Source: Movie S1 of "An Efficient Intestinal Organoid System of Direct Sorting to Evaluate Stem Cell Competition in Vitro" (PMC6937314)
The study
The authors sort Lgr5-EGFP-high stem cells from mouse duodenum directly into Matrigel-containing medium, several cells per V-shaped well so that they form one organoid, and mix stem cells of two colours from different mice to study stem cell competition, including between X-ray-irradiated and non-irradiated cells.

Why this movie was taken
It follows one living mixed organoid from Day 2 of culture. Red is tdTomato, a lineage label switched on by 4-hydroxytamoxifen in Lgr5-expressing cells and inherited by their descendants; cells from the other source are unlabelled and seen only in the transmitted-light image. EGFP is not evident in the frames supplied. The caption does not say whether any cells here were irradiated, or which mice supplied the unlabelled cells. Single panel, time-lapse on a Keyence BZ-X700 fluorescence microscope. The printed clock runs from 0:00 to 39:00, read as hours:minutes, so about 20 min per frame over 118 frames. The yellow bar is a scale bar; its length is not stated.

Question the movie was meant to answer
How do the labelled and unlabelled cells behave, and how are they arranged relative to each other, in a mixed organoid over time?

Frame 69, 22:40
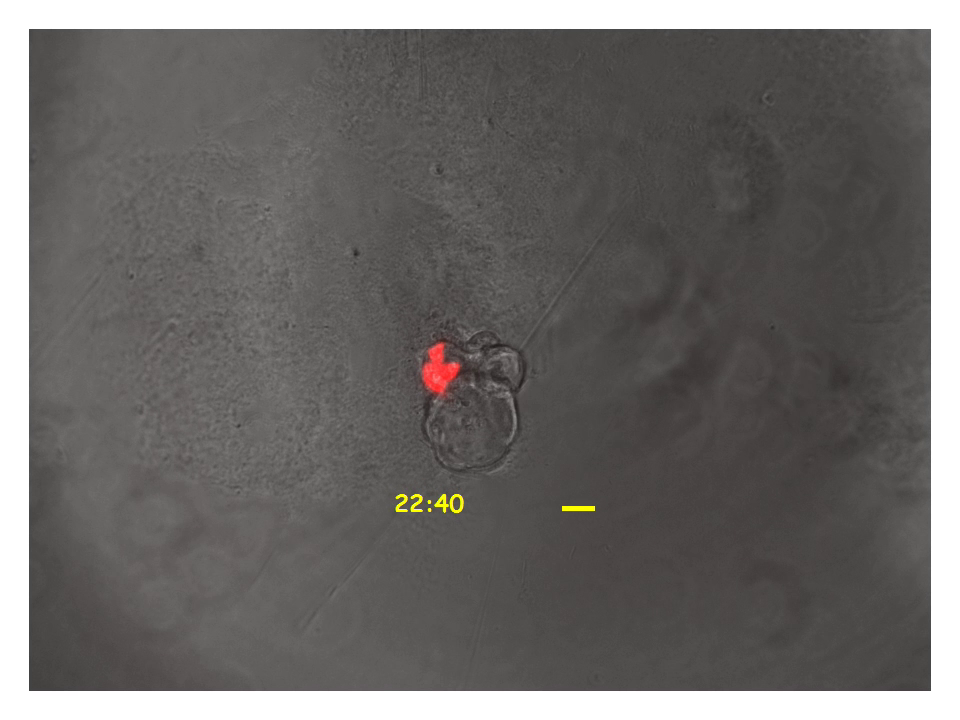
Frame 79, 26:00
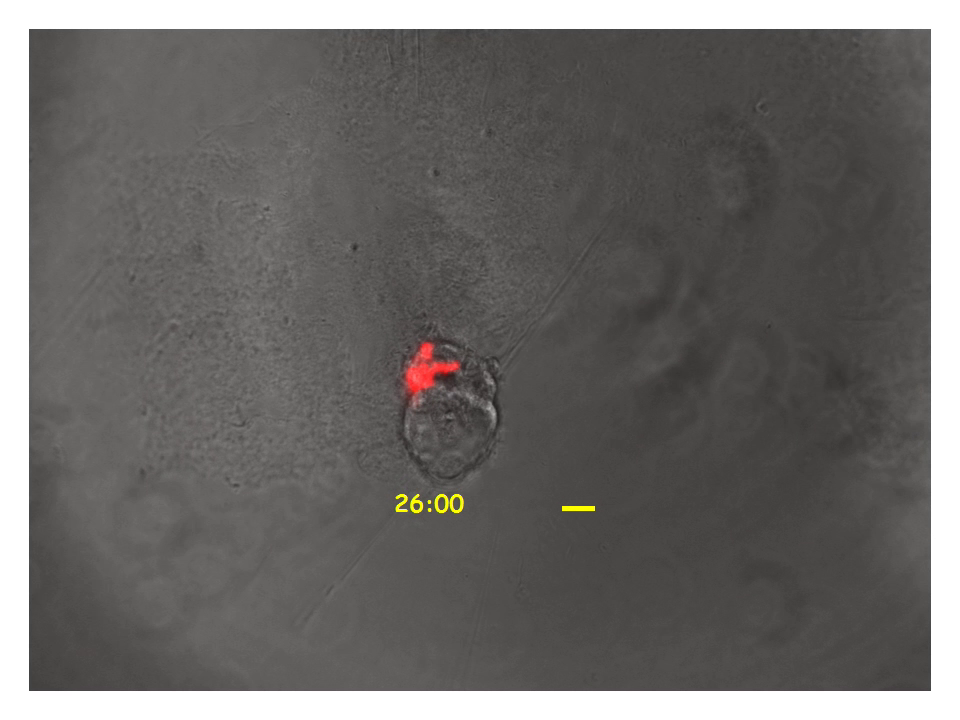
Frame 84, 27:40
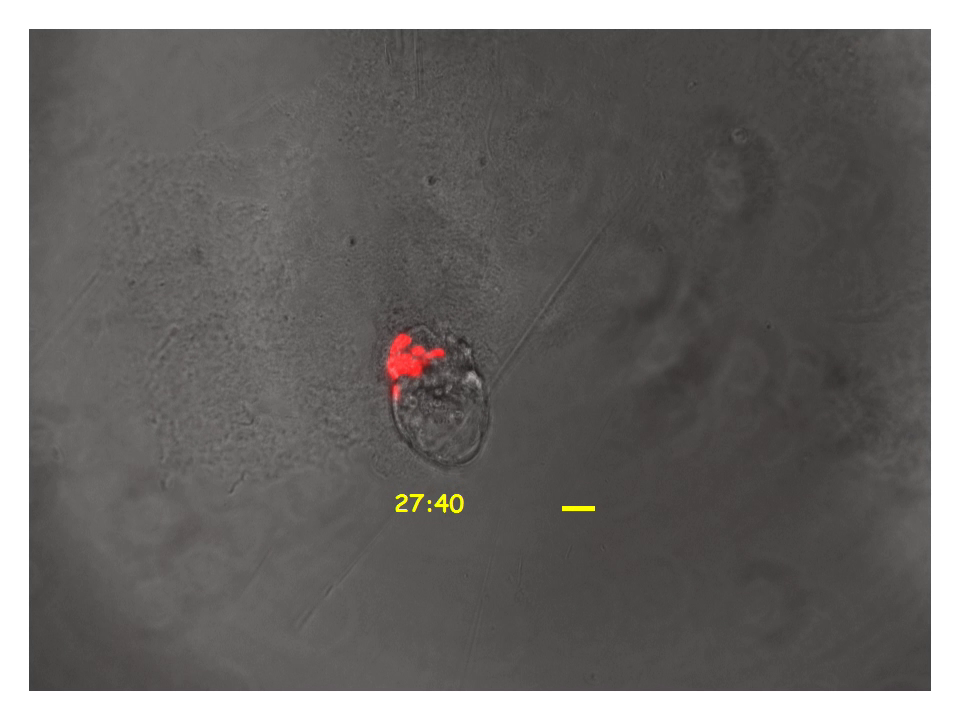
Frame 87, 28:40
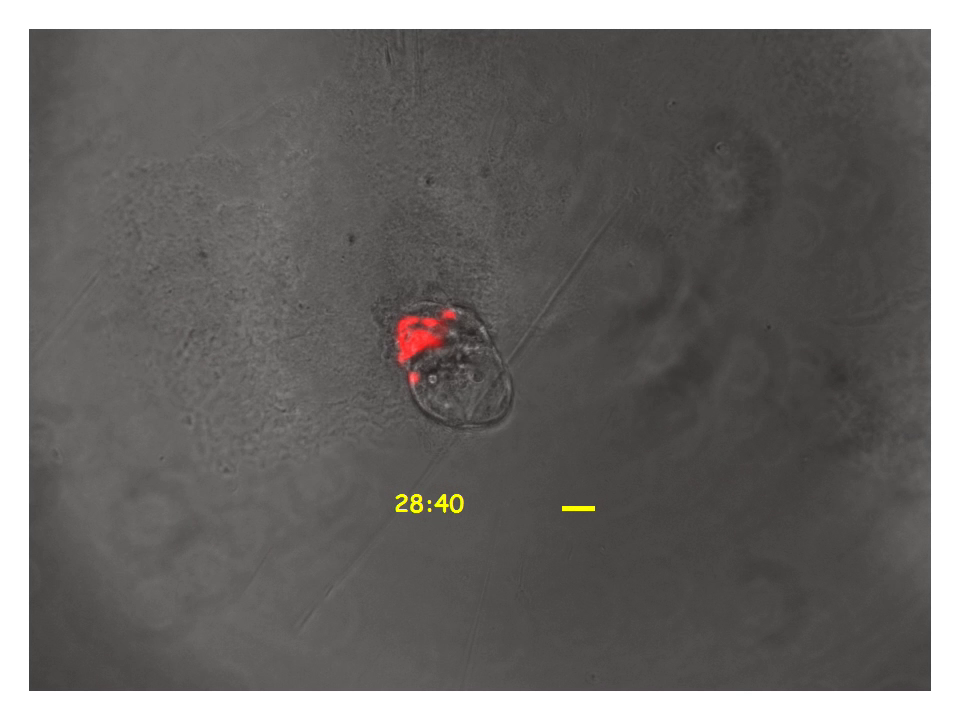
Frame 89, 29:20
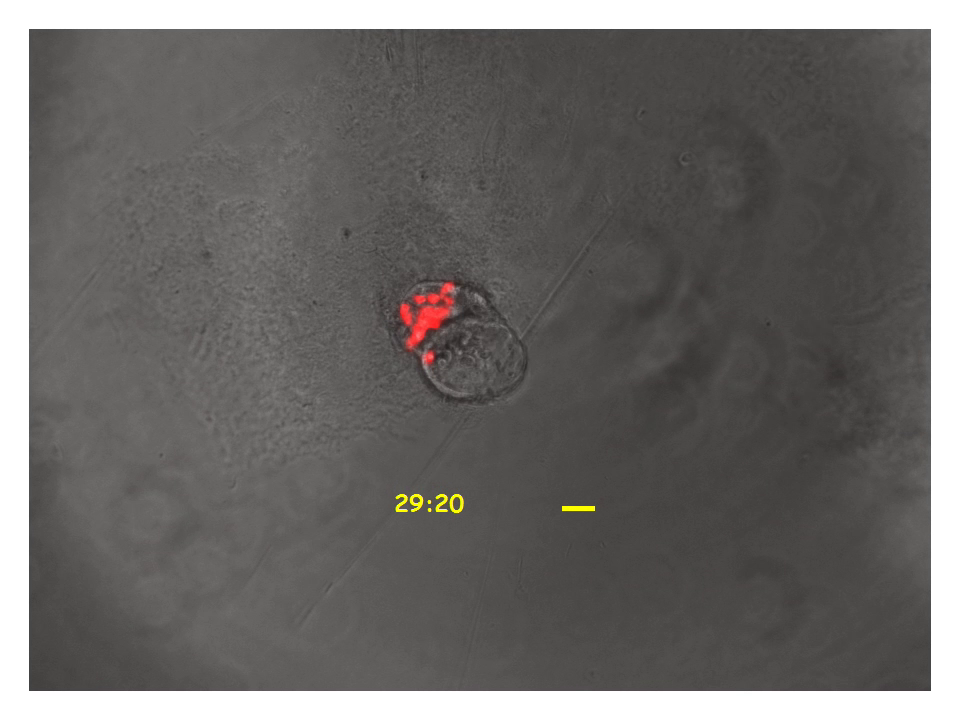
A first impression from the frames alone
The labelled arm advances as the neighbouring unlabelled lobe collapses. Frames: the ring-shaped lobe loses its ring around 24:20 and crumples up to 26:00. In the same interval labelled cells extend a narrow arm into the tissue beside it, which then becomes beaded by 27:40. The steeper rise in labelled area noted after about 25:00 begins then. Inference: deflation of an unlabelled lumen could open space or drag attached labelled cells inward. Mixing would then be driven by lumen mechanics and not by clonal fitness, which matters for reading competition assays. Coincidence or rolling remains possible.

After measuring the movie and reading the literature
Red cells stretch as a neighbouring lobe collapses
In one two-colour gut organoid, a patch of red cells drew out into an arm while a neighbouring uncoloured lobe crumpled and shrank, but this happened once, the arm tip stayed almost still in the dish, and the cause could not be tested.

What cannot be tested comes first. Showing that a collapsing lumen moved the labelled cells needs 3D tracking, a lumen marker, a drained lumen and repeats. None is available: there is one event, in one organoid, in the paper's only movie.

The two parts of the event are real. The small unlabelled lobe loses its clean ring between 23:20 and 24:20, looks crumpled until 25:40, and then its outer edge retreats from x = 518 to 482 px in three frames. Meanwhile the red patch draws out an arm. Its horizontal span grows slowly from 39 to 47 px, then reaches 61 px within two frames, the largest such rise in the movie at three thresholds. The background moves by about a pixel and red intensity is steady.

Three findings narrow the description. Ring loss and shrinkage are separate steps, and the arm starts with the first. The tip stays at x = 455-463 for seven hours while the red body slides left; of the 22 px gained in frames 72-80, 18 come from the body, although in the last two frames the tip itself moves 8 px. And by Feret diameter, which ignores in-plane turning, an equal rise follows at frames 84-86, after the lobe has gone. Elongation therefore does not need a shrinking lobe.

The best reading is that the lobe compacts or merges and attached red cells are reshaped along the join (about 0.4). One smooth outline encloses the parts at frames 86-87, but merging and pulling are inferred. Rolling is nearly as likely (about 0.35): the cyst image is steady until frame 78, then turns by several degrees in the same frames, and red area rises by about a fifth. The in-plane turn is too small to make the arm; out-of-plane turning cannot be measured. Lobe retreat and arm growth correlate weakly from frame to frame. At 9:00-10:00 the large cyst lost its firm ring without an arm, but it did not shrink.

The wider claim, that mixing is driven by lumen mechanics and not fitness, cannot be judged. The paper says only that the colours "were adjacent and moved for growth"; Figs 1, 5 and 6 and the supplement text do not show this event.

Nearest in print are lumen fusion in other epithelia, deflation reshaping gut organoids and rapid crypt-cell rearrangement after ablation. What is left is one suggestive example, worth repeating with 3D imaging in equal-fitness mixtures.

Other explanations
1. Rolling or out-of-plane turning brings an existing arm into profile (about 0.35). For: mean red area rises about 20% between f73-78 and f79-84; the cyst image is about still in f72-78 (steps of -1 to +3 deg) but turns by -4, -2, -2 and -5 deg in the four steps f78-82 (correlations 0.44-0.70); the organoid moves and tilts strongly at f84-89. Against: about 7 deg of in-plane turn from f78 to f80 cannot explain a 10.8 px Feret rise, and lobe, patch and cyst keep their order to f80. The rotation method recovered an artificial 12 deg turn, an easy control, and is blind to out-of-plane turning.
2. Active crawling or rearrangement of red cells (about 0.15). For: narrow, directed arm. Against: tip nearly fixed in the dish over f61-82; no single cells resolved.
3. Growth and division alone (about 0.05). Against: 14 px in 40 min.
4. Drift, focus, bleaching or display scaling (about 0.05). Against: background within about 1.2 px in f70-81, steady intensity, three thresholds agree. Focus may contribute to the loss of the ring's appearance.
The remainder, beyond the 0.4 for shrinkage or merging, is unassigned.
Internal comparison, 1 case: the large cyst loses its firm dark ring at f28-31 with no arm (span 25-26 px). It did not visibly shrink, so this only shows that ring loss alone is not sufficient.

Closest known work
Nearest opened: PMC12238380, neighbouring lumens in MDCK cysts, pancreatic spheres and epiblasts fuse to one, by pressure or cell motion. Same: a small lumen lost beside another. Differs: not intestinal, no two clones followed.
PMC11999871 (opened): lumen deflation reshapes intestinal organoid epithelium (crypt budding). Differs: no neighbouring clone.
PMC6054609 (opened): after ablation of 1-3 crypt cells, neighbouring Lgr5 cells rearrange within about 2 h without division. Differs: laser damage in vivo, no lumen collapse.
PMC8666359 (opened): mixed gut organoids with time-lapse; notes that they can fuse. PMC8689363 (opened): fused two-colour co-cultures as a method. Neither passage set describes a lumen-linked arm.
PMC8278394 (search result only, a check, not opened): elimination of wild-type cells in mixed organoids.
Left as new: one example of a labelled clone elongating while an adjoining unlabelled lobe shrinks, cause unknown.

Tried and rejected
Whole-organoid texture segmentation failed by including textured gel; its values are not used. Replaced by kymograph, circle fit and edge detector, the last unreliable in early frames.
My earlier statement that the f78-80 step was more than twice any earlier change at every threshold was wrong: the ratios are 1.75, 2.3 and 2.0.
Uniqueness of the f78-80 elongation: not supported by Feret diameter.
Tip travelling far through the dish: rejected. A growth break at about 25 h: not supported (one- and two-break fits put the first break at 11.6-13 h; the better three-break fit has a steep 26-28 h segment).
Lagged correlation: weak. In-plane rotation alone: too small. Lumen fluid passing into the cyst: not testable here.

